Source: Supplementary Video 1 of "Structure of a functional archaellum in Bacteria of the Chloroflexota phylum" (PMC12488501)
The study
The archaellum is a rotary, ATP-driven motility filament known from Archaea. The authors search bacterial genomes of the Chloroflexota phylum for archaellum genes, and study the cultivated thermophilic filamentous bacterium Litorilinea aerophila, previously described as nonmotile, by microscopy, cryoEM and phylogenetics.

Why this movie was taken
It is one of seven time-lapse videos used to examine the behaviour of live cells. Cells of the cultured strain (no mutant or drug treatment is mentioned) were taken from a semi-solid agar motility plate, incubated 90 min at 55 °C in filtered marine broth, diluted in prewarmed broth and imaged in a glass-bottomed dish on a microscope preheated to 55 °C. Single panel, phase contrast, 100x objective, no fluorescent label; cells appear as dark rods with bright halos. The thin coloured lines are most likely TrackMate tracks of detected objects; their colour code is not explained. Frame interval given in the methods is 0.051 s; no clock is printed, and whether every recorded frame was exported is not stated. Scale bar 10 µm.

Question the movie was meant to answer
Do the cells change position or orientation in liquid, and if so, which cells and in what manner?

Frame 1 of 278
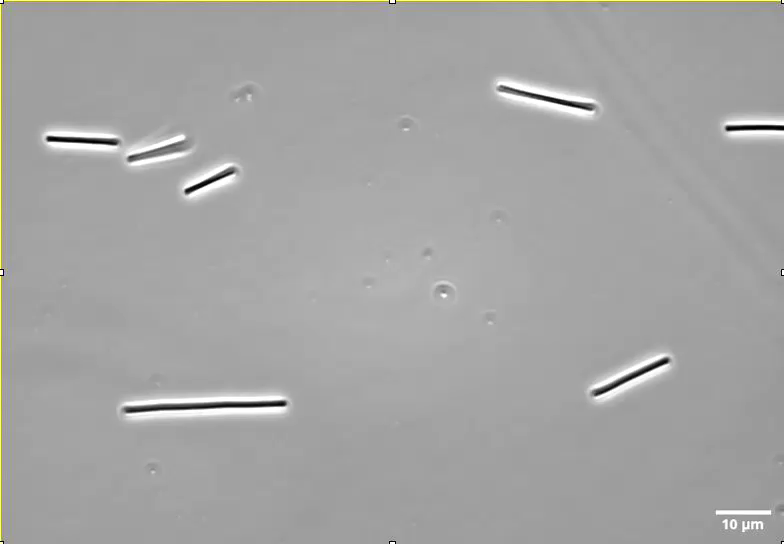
Litorilinea aerophila is a thermophilic Chloroflexota bacterium that grows as filaments, probably chains of cells joined end to end, although no septa are resolved here, so each dark rod may be one cell or several. The question is whether these rods move themselves. An archaellum, as known from Archaea, is a thin helical filament turned by an ATP-driven motor in the cell envelope; its rotation pushes on the surrounding liquid, and the body counter-rotates. Such a filament is about 10 nm thick, far too thin for phase contrast, so its action would have to be inferred from how the body moves. At 55 °C the cells are near their growth temperature, where an active motor should have energy to work.

Seven stiff, nearly straight rods lie well apart, from about 10 to 30 µm long, with one cut off by the field edge. Most are sharply focused along their length, so they lie nearly flat in the focal plane. One short rod is smeared into a fan at one end, which hints that this end is swinging or tilted out of focus. A single frame cannot establish movement. Brownian motion and flow must also be excluded: flow should carry neighbours together, and diffusion should turn long rods only slowly.

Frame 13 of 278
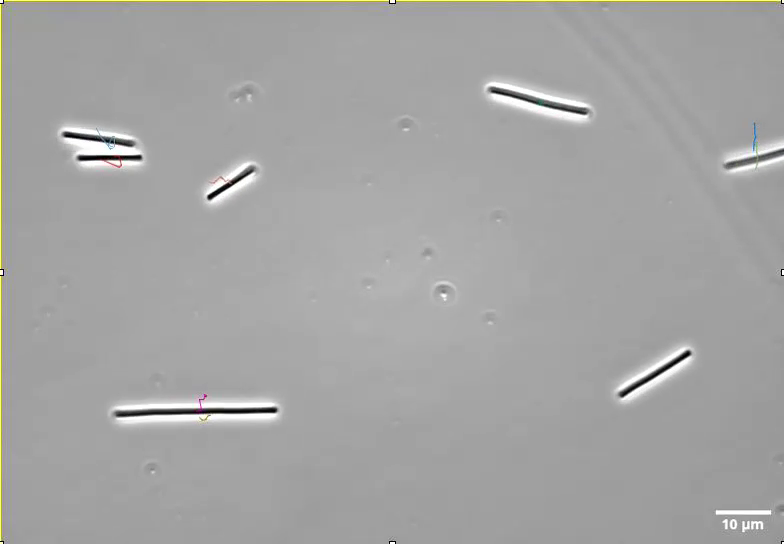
Several Litorilinea rods are swimming in liquid, each on its own course, which neither a shared current nor diffusion explains. Two neighbours travel in opposite directions: the rod with the blurred end shifts about 9 µm, sharp end first, and slides alongside a rod that advanced about 3 µm the other way. Two other rods of about 10–15 µm each progress about 4 µm, mostly end-first. If every recorded frame was kept, this took about 0.6 s, giving roughly 5–15 µm/s; diffusion should move rods this size by only about a micrometre. The rods move about twice as far across every fourth frame gap, as if a frame were missing there, so true times may be a quarter longer.

The rod cut off by the field edge instead slides 5–7 µm broadside while tilting. That is not end-first swimming; liquid flow or a hidden sideways thrust could cause it.

The longest filament shifts less than 2 µm, possibly because drag grows with length, and another long rod mainly rocks. A rotating filament, perhaps an archaellum, could supply the thrust, but the movie cannot identify the motor.

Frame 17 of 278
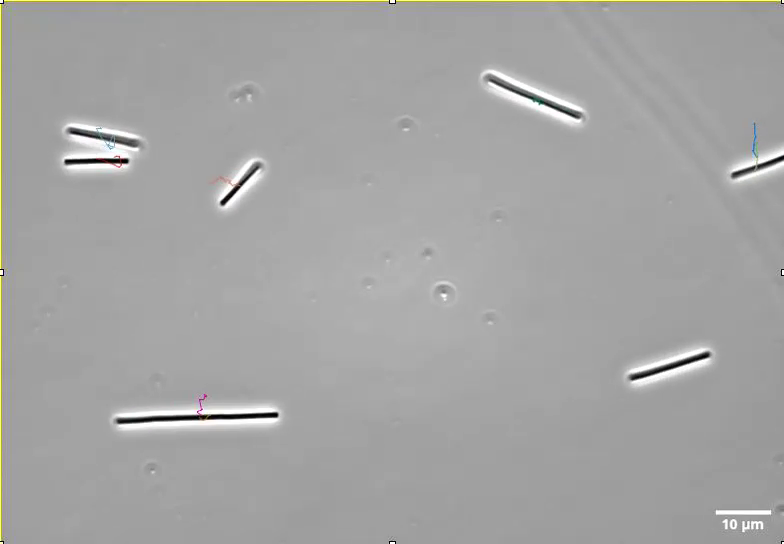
The swimming rods are steering as well as advancing, and their thrust appears uneven from moment to moment. The isolated rod of about 15 µm advances roughly 3 µm while turning about 15°. The shortest rod first swings slightly one way, then about 20° the other; its sharply focused end sweeps furthest while its opposite end stays blurred, so it is probably wobbling in three dimensions. At the nominal interval this all takes 0.2 s, when diffusion should turn rods this long by only a few degrees.

The paired rods still slide in opposite directions. The faster one covers most of its 2.4 µm in the first half, tips and levels again, then nearly stalls, perhaps because its motor slows or its neighbour adds drag. Off-axis thrust, or a slightly bent body counter-rotating against a spinning filament, could produce such rocking.

The longest filament shifts about 1 µm broadside with little net axial progress, so this is not evidence of end-first swimming.

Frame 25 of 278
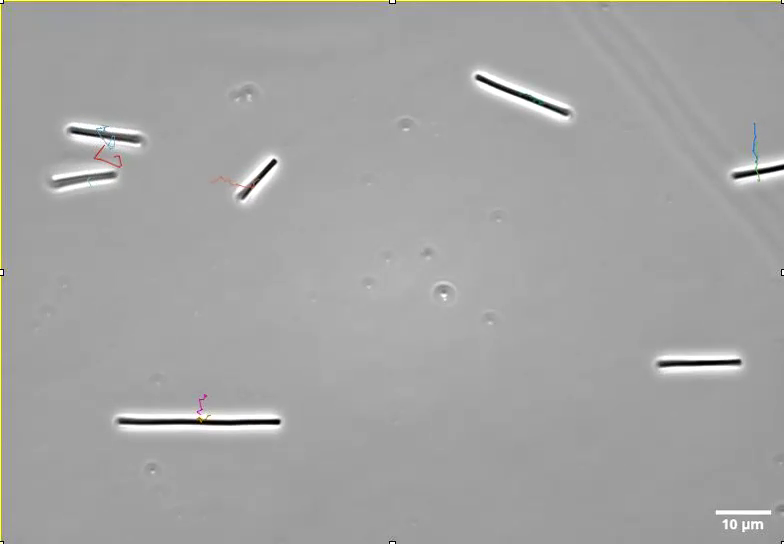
The Litorilinea rods are propelling themselves unequally, and their bodies appear to roll or wobble as they go. The isolated 15 µm rod cruises about 5 µm at a nearly even pace (about 13 µm/s at the nominal interval) while veering another 15°. The shortest rod travels about 3 µm, mostly end-first, and seesaws: its blurred leading end comes into focus as its trailing end blurs.

Of the paired rods, one barely advances. The other swings one way and then back past level, moves about 4 µm away, largely sideways, and fades as it leaves focus. Their earlier sliding was therefore not lasting attachment; steering, flow between them or contact could have separated them.

The long rod I described as mainly rocking now gains about 2 µm, nearly along its axis, so it can also make progress. The longest filament and the rod at the field edge tilt back and forth with little net travel. A slightly bent body counter-rotating against a spinning filament would rock this way, although sampling is too coarse to give a rotation rate.

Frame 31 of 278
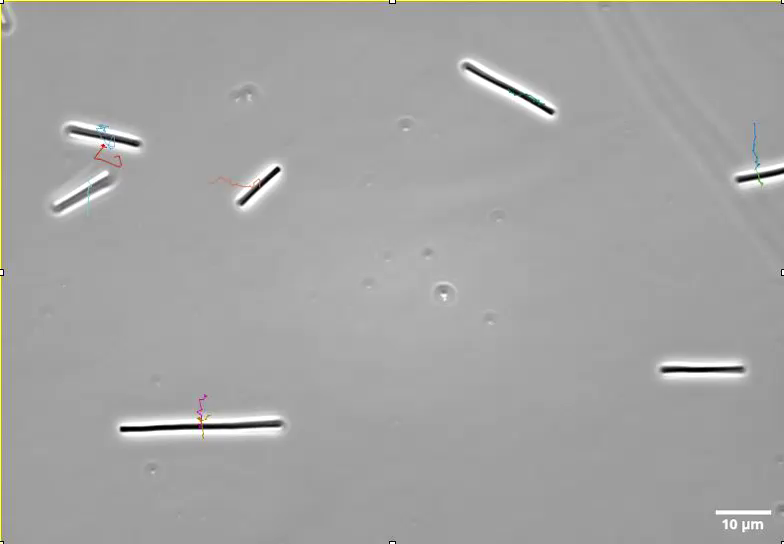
Thrust in the Litorilinea rods switches between progress and stalling, and different cells do so at different times. The long rod that earlier mainly rocked now advances about 3 µm end-first over a nominal 0.3 s, while veering about 6°, most of it as it slows near the end. The roughly 15 µm rod that had been cruising gains only about 1.5 µm, largely sideways, while rocking. Its motor may have paused, or its torque may now go into wobbling.

The defocused rod of the former pair pivots about 20°, far more than diffusion should allow. One end sweeps nearly 5 µm while the other stays nearly in place, perhaps because of off-axis thrust or weak tethering. The shortest rod seesaws with little end-first progress.

Several rods shift about 1 µm or more in the same sideways direction. A very faint, far-out-of-focus object also crosses broadside, obliquely the same way, at about 100 µm/s, too fast and too sideways for swimming. The deeper liquid is therefore probably flowing, with only weak drift near the glass, where debris stays still. The long rod's advance runs against that drift.

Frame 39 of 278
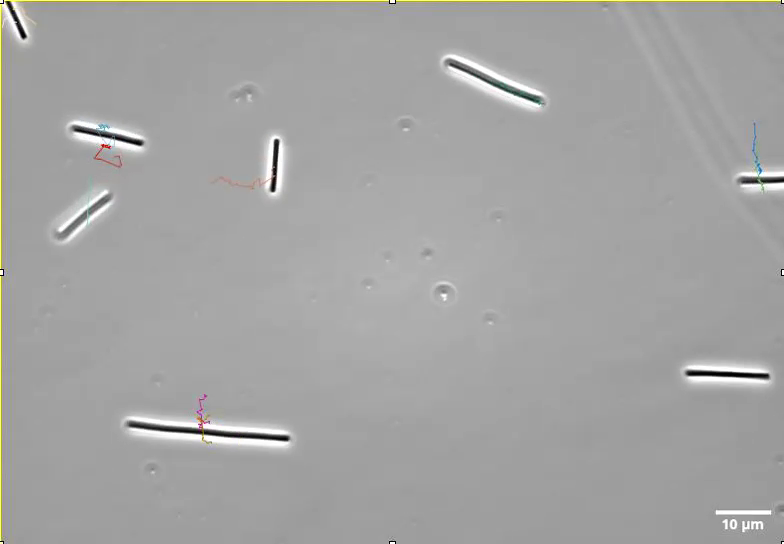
The shortest rod makes the sharpest turn so far, showing that these Litorilinea cells can change heading abruptly. After a small swing the other way, it pivots almost 50° in about 0.2 s nominal, roughly ten times what diffusion should give a 9 µm rod, then nearly stops turning. Its centre gains about 4.5 µm, mostly toward the end that was already leading, so I see no reversal; uneven or off-axis thrust is a likely cause, though the motor itself remains unseen.

The 15 µm rod resumes end-first swimming (about 4.5 µm, near 11 µm/s), so its stall was temporary. The other long rod continues along its axis, about 3 µm, against the drift.

The defocused rod slides about 4 µm broadside with both ends moving, which weakens my tethering idea. Its former partner mainly rocks in place, so a uniform current cannot explain the slide. The faint object still races past far out of focus, however, so the liquid probably moves faster with depth and may carry this rod. The longest filament only tilts about 6°, while another rod noses into the field and comes into focus.

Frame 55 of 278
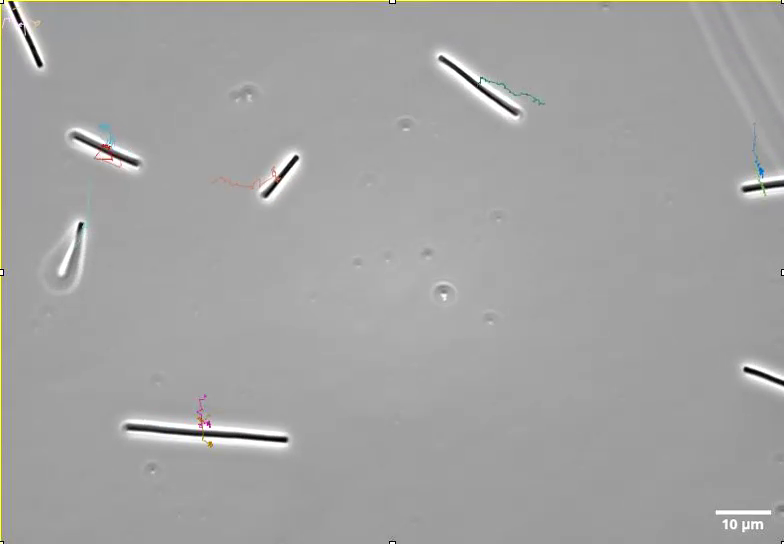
The Litorilinea rods mix end-first swimming with three-dimensional reorientation. The 15 µm rod cruises about 10 µm at a steady pace (nominally 13 µm/s) and begins leaving the field. It tips slightly one way, then swings about 20° the other within roughly 0.15 s, and holds the new heading without slowing, so steering need not interrupt thrust. The other long rod goes the opposite way, gaining about 3 µm and veering about 13°, then nearly stalls; the newcomer noses in another 6 µm, its tip blurring midway and sharpening again.

The defocused rod pitches steeply: one end becomes sharp while the other fans into blur, the body looks shorter, and its heading swings about 40°. The fan in the first frame was probably this same tilt. The shortest rod turns 35° further, more gradually than before. The former partner rocks, its ends trading focus, consistent with a rolling, wobbling body, while drifting about 2.5 µm sideways.

The longest filament still only rocks slightly, with no sustained end-first travel.

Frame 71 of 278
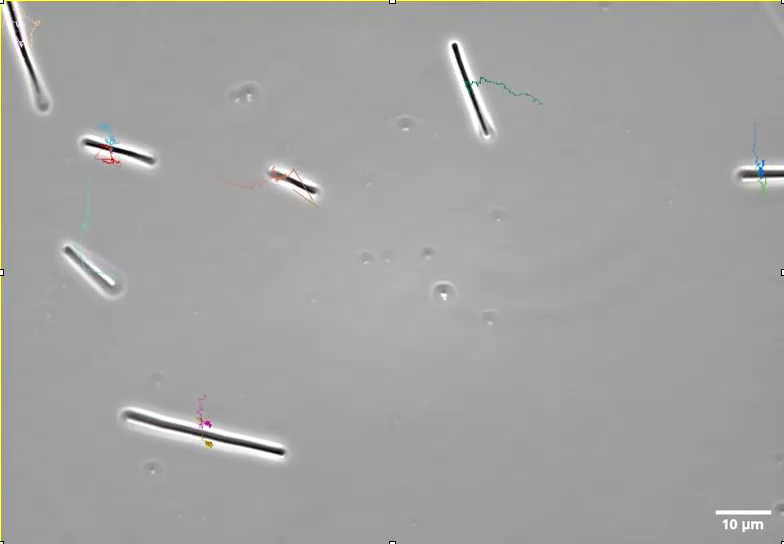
Reorientation now dominates in several Litorilinea rods, while others keep swimming. The shortest rod turns about 70° in a nominal 0.8 s, in two bursts separated by a pause, while its centre moves only about 3 µm; diffusion should give it roughly 10°. The defocused rod swings about 75° the opposite way, also unevenly, and its fan narrows as it levels back toward the focal plane. Opposite turns argue against one shared flow, and the bursts suggest thrust that varies in strength or direction.

The long rod that had nearly stalled turns about 33° with little end-first gain, rocking back slightly between larger swings. That fits off-axis thrust on a wobbling, rolling body.

The newcomer noses in another 8 µm (near 10 µm/s), veering one way and back as its leading tip leaves focus, and the 15 µm rod swims out of view. The rod that had been rocking gains about 2.5 µm, mostly end-first. The longest filament tilts about 9° early, then holds, without net travel.

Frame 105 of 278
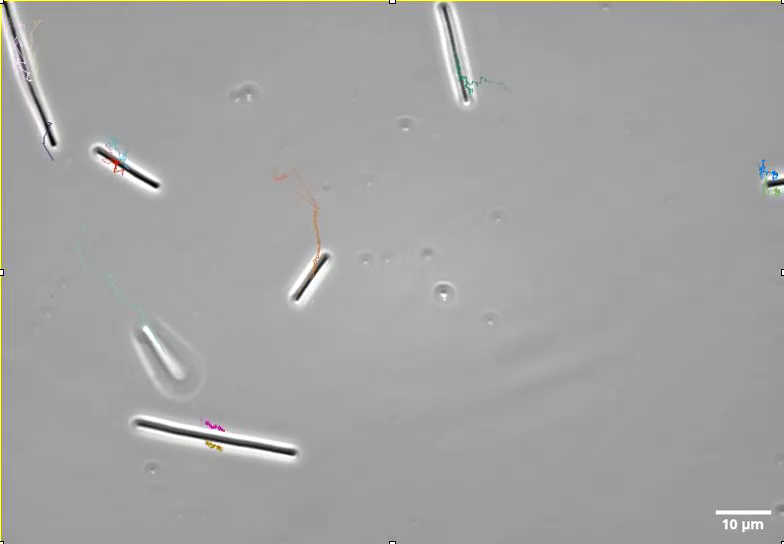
The shortest Litorilinea rod now swims a long curved path of its own. It travels about 18 µm in a nominal 1.7 s (near 10 µm/s), keeping the same end in front while its heading sweeps about 105° in one sense. Diffusion should turn it only about 15° in that time. A helical propeller near glass makes other bacteria circle, so this rod is possibly close to a surface.

The defocused rod nearly stalls as it swings about 45°, then accelerates, covering about 20 µm while turning partly back, and its whole body goes out of focus. Two faint objects much further out of focus cross broadside in the same oblique direction, at about 100 µm/s, so deeper liquid is probably flowing that way. The rod may be gaining speed from this current as well as from its own thrust.

The long rod that had been turning rocks by roughly 10° before gaining most of its 7 µm late, along its axis and against the drift, which flow cannot explain.

The newcomer, now at least 28 µm long in view, pauses and then advances about 7 µm. The longest filament, of similar length, slips only about 2 µm, so length alone does not prevent travel.

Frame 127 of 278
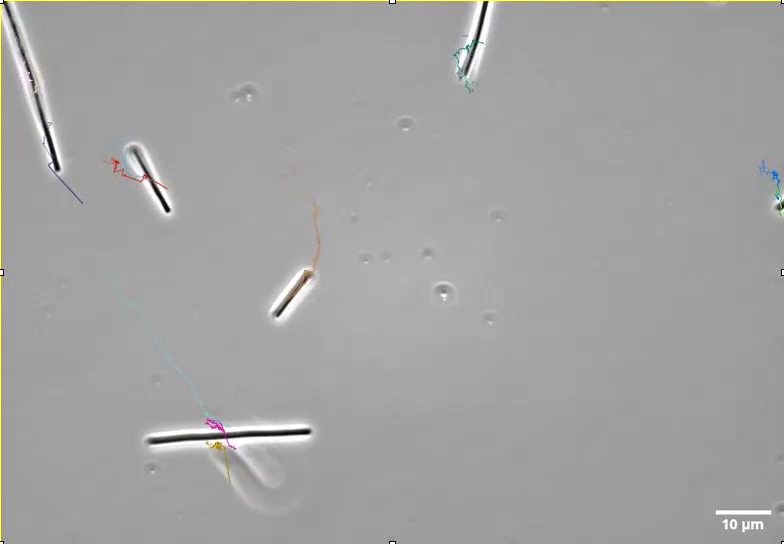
One Litorilinea rod now moves much faster than the rest: the defocused rod covers about 25 µm in a nominal 1.1 s (over 20 µm/s), travelling end-first. It crosses the longest filament without stopping and stays blurred while the filament stays sharp, so it probably passes at another depth. It heads the same way as the faint object that sweeps out of the field early on, so a current that strengthens with depth may add to its speed; less wall drag or a stronger motor are alternatives.

The longest filament tilts about 15°, mostly before the crossing, and slips back about 1 µm before sliding roughly 3.5 µm forward along its axis. This could be weak propulsion of its own, the general drift, or flow from the passing rod.

The shortest rod stalls for about half a second, slipping back slightly and rocking in and out of focus, then gains about 5 µm with the same end leading. This resembles a pause in thrust more than a sustained reversal.

The former partner turns a steady 30° and advances about 5 µm, its trailing end blurring. The newcomer advances 4 µm, bowed midway and then straighter, which would fit a bent body rolling.

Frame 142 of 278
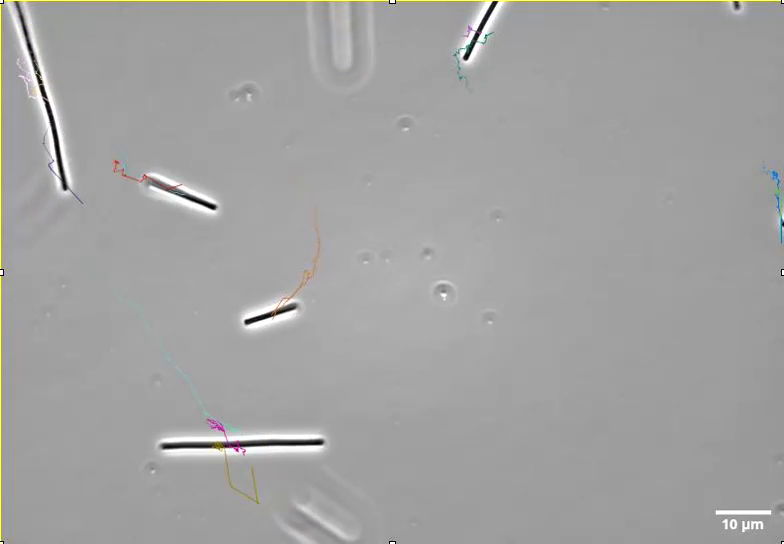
Fast travel now appears in two Litorilinea rods, both well out of focus. The one that crossed the longest filament goes roughly another 16 µm in a nominal 0.8 s (about 20 µm/s), and another noses in at a similar speed. Both head broadly the same way as the faint deep objects seen earlier, so a current above the glass may help carry them. Weaker wall drag or stronger motors are alternatives; their end-first attitude alone does not separate these.

The shortest rod has recovered from its stall: it turns about 35°, mostly early, then advances, gaining about 5 µm with the same end leading, against the sideways drift. The former partner also gains about 6 µm but turns about 37° in the opposite sense as its blurred trailing end levels. Circling near one surface with identical propellers would not explain both; opposite motor rotation, different surfaces or off-axis thrust could.

The longest filament keeps sliding over 2 µm along its axis after the fast rod has moved away, so flow from that crossing is unlikely. Weak self-propulsion or general drift remains. The newcomer's tip swings out and partly back as it advances, consistent with a bent, rolling body.

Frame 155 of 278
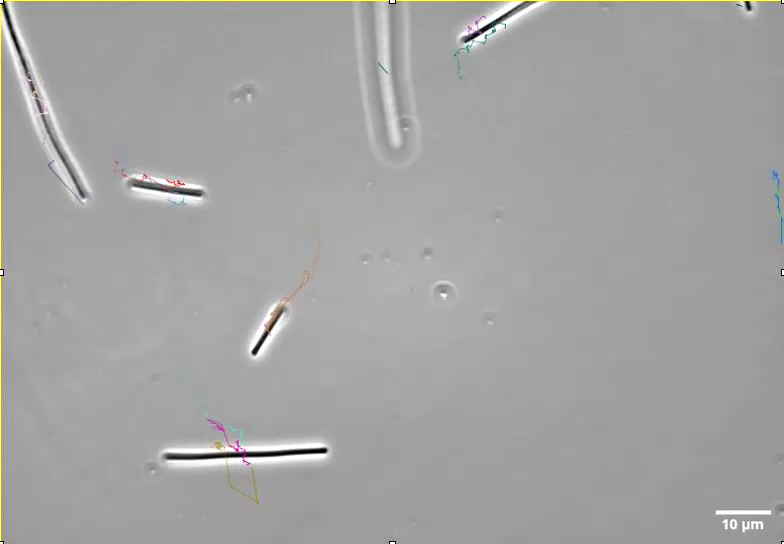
The former partner rod backs up for the first time, so at least one Litorilinea cell may be able to reverse. It stops advancing early, turns about 15°, then moves roughly 3 µm along its axis with its blurred former trailing end in front, over a nominal 0.45 s. Its neighbours move other ways, so shared flow is unlikely. In Archaea, switching archaellum rotation can reverse swimming; here a brief reversal, off-axis thrust or local flow all remain possible.

The shortest rod barely turns at first, then pivots about 40°, half of it within some 0.1 s, while gaining only 3 µm and trading focus between its ends. A rod crossing the field edge also swings about 36°, fastest late.

The newcomer's tip advances over 4 µm as the body straightens and then bends the opposite way, which strengthens the idea of a rolling, bent body. The entering defocused rod swims at nearly 25 µm/s, partly sideways. The longest filament's axial slide fades, leaving mostly broadside drift.

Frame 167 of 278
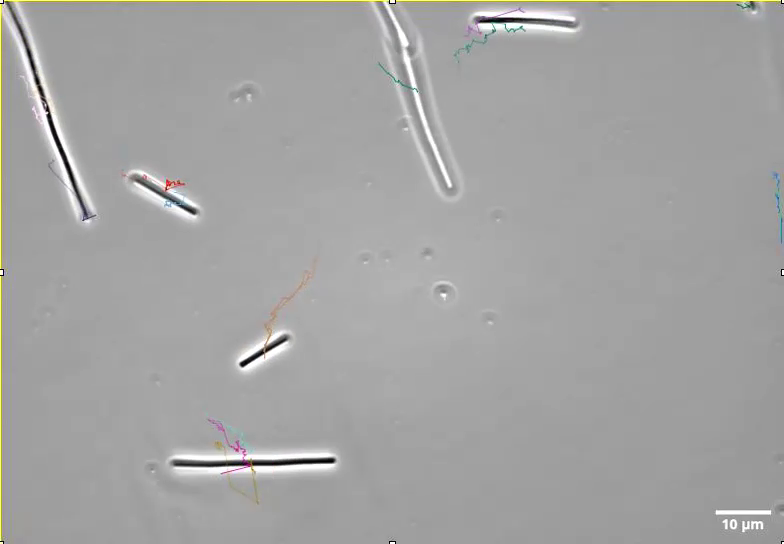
Reorientation, with less travel, dominates in the sharper Litorilinea rods. In a nominal 0.6 s, the shortest rod turns about 25°, most of it in one burst of 0.1–0.15 s, and moves about 4 µm obliquely. The former partner turns about 20° in two steps around a nearly stationary centre, one end blurring, so its brief backing-up has not become sustained reverse swimming.

The rod at the edge swings about 30° into full view, showing a length near 18 µm. It is the long rod that earlier swam the opposite way and partly left the field; the end that led it out now leads it back, so it has changed course by pivoting, not by reversing. These three turn in the same sense, while the defocused rod veers oppositely, so one shared rotation is unlikely; local flow remains possible.

The defocused rod's tip moves about 12 µm, much of it sideways, and the rod sharpens as it nears focus. A kink now shows in its body, possibly a flexible junction between cells in a chain, or two overlapping filaments. The newcomer advances about 3 µm. The longest filament tilts about 5° and back, shifting under 2.5 µm.

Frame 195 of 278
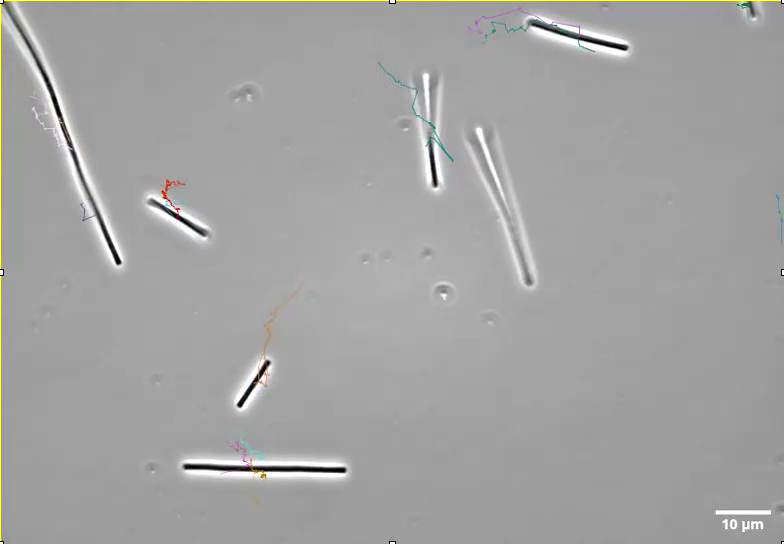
The kinked body is really two Litorilinea rods travelling near each other, which corrects my flexible-junction guess: they separate sideways over the first 0.7 s (nominal) and then move as distinct rods of about 29 and 19 µm. Both keep the same end in front at near 15 µm/s and their headings diverge. They head the same way as the deep current, which may contribute to their similar course. The shorter one's leading end sharpens while its tail fans out, so it is pitching through depth.

The newcomer shows over 50 µm in view, well beyond the filament I called longest. Its tip gains about 10 µm as its bow changes sides three times, roughly every 0.7 s, with bends passing between bow and S shapes. That fits a bent body rolling about its axis as it advances; a bending wave could look similar. The 18 µm rod advances 10 µm mostly end-first, stalling midway.

The shortest rod drifts obliquely, then nearly halts and swings about 20° one way, 20° back and about 25° forward. The last swing spans one frame gap that may hide a missing frame, so it may be less abrupt than it looks. The former partner also rocks, while the 29 µm sharp filament tilts and recovers with little travel.

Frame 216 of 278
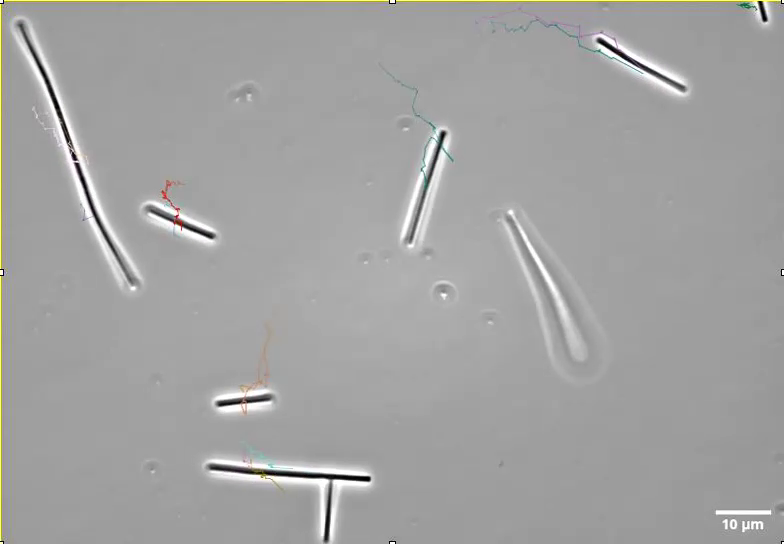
Litorilinea rods of very different lengths keep moving, in bursts or at uneven speed. The 29 µm sharp filament slips about 4.5 µm along its axis: over 2 µm within a nominal 0.2 s, a stall, then another late burst. The first burst precedes any visible neighbour; weak self-propulsion could cause it, although the slip follows the general drift. Another rod then noses in at over 20 µm/s and meets the filament in a T, turning nearly 20°. This entrant is sharp and fast and runs across and against the drift, so it must be swimming; neither focus nor flow sets its speed.

The defocused 29 µm rod holds about 15 µm/s as its leading end blurs, tilting in depth. Its 19 µm companion levels into focus, slows and turns 20° the opposite way, so their shared course was temporary. Slowing as it nears the focal plane would fit a current that weakens toward the glass, or more wall drag there. The 18 µm rod roughly doubles its speed.

The shortest rod pivots about 50° in two steps, and the former partner rocks. The newcomer, now fully in view at about 51 µm, advances 5 µm while its bow changes sides again.

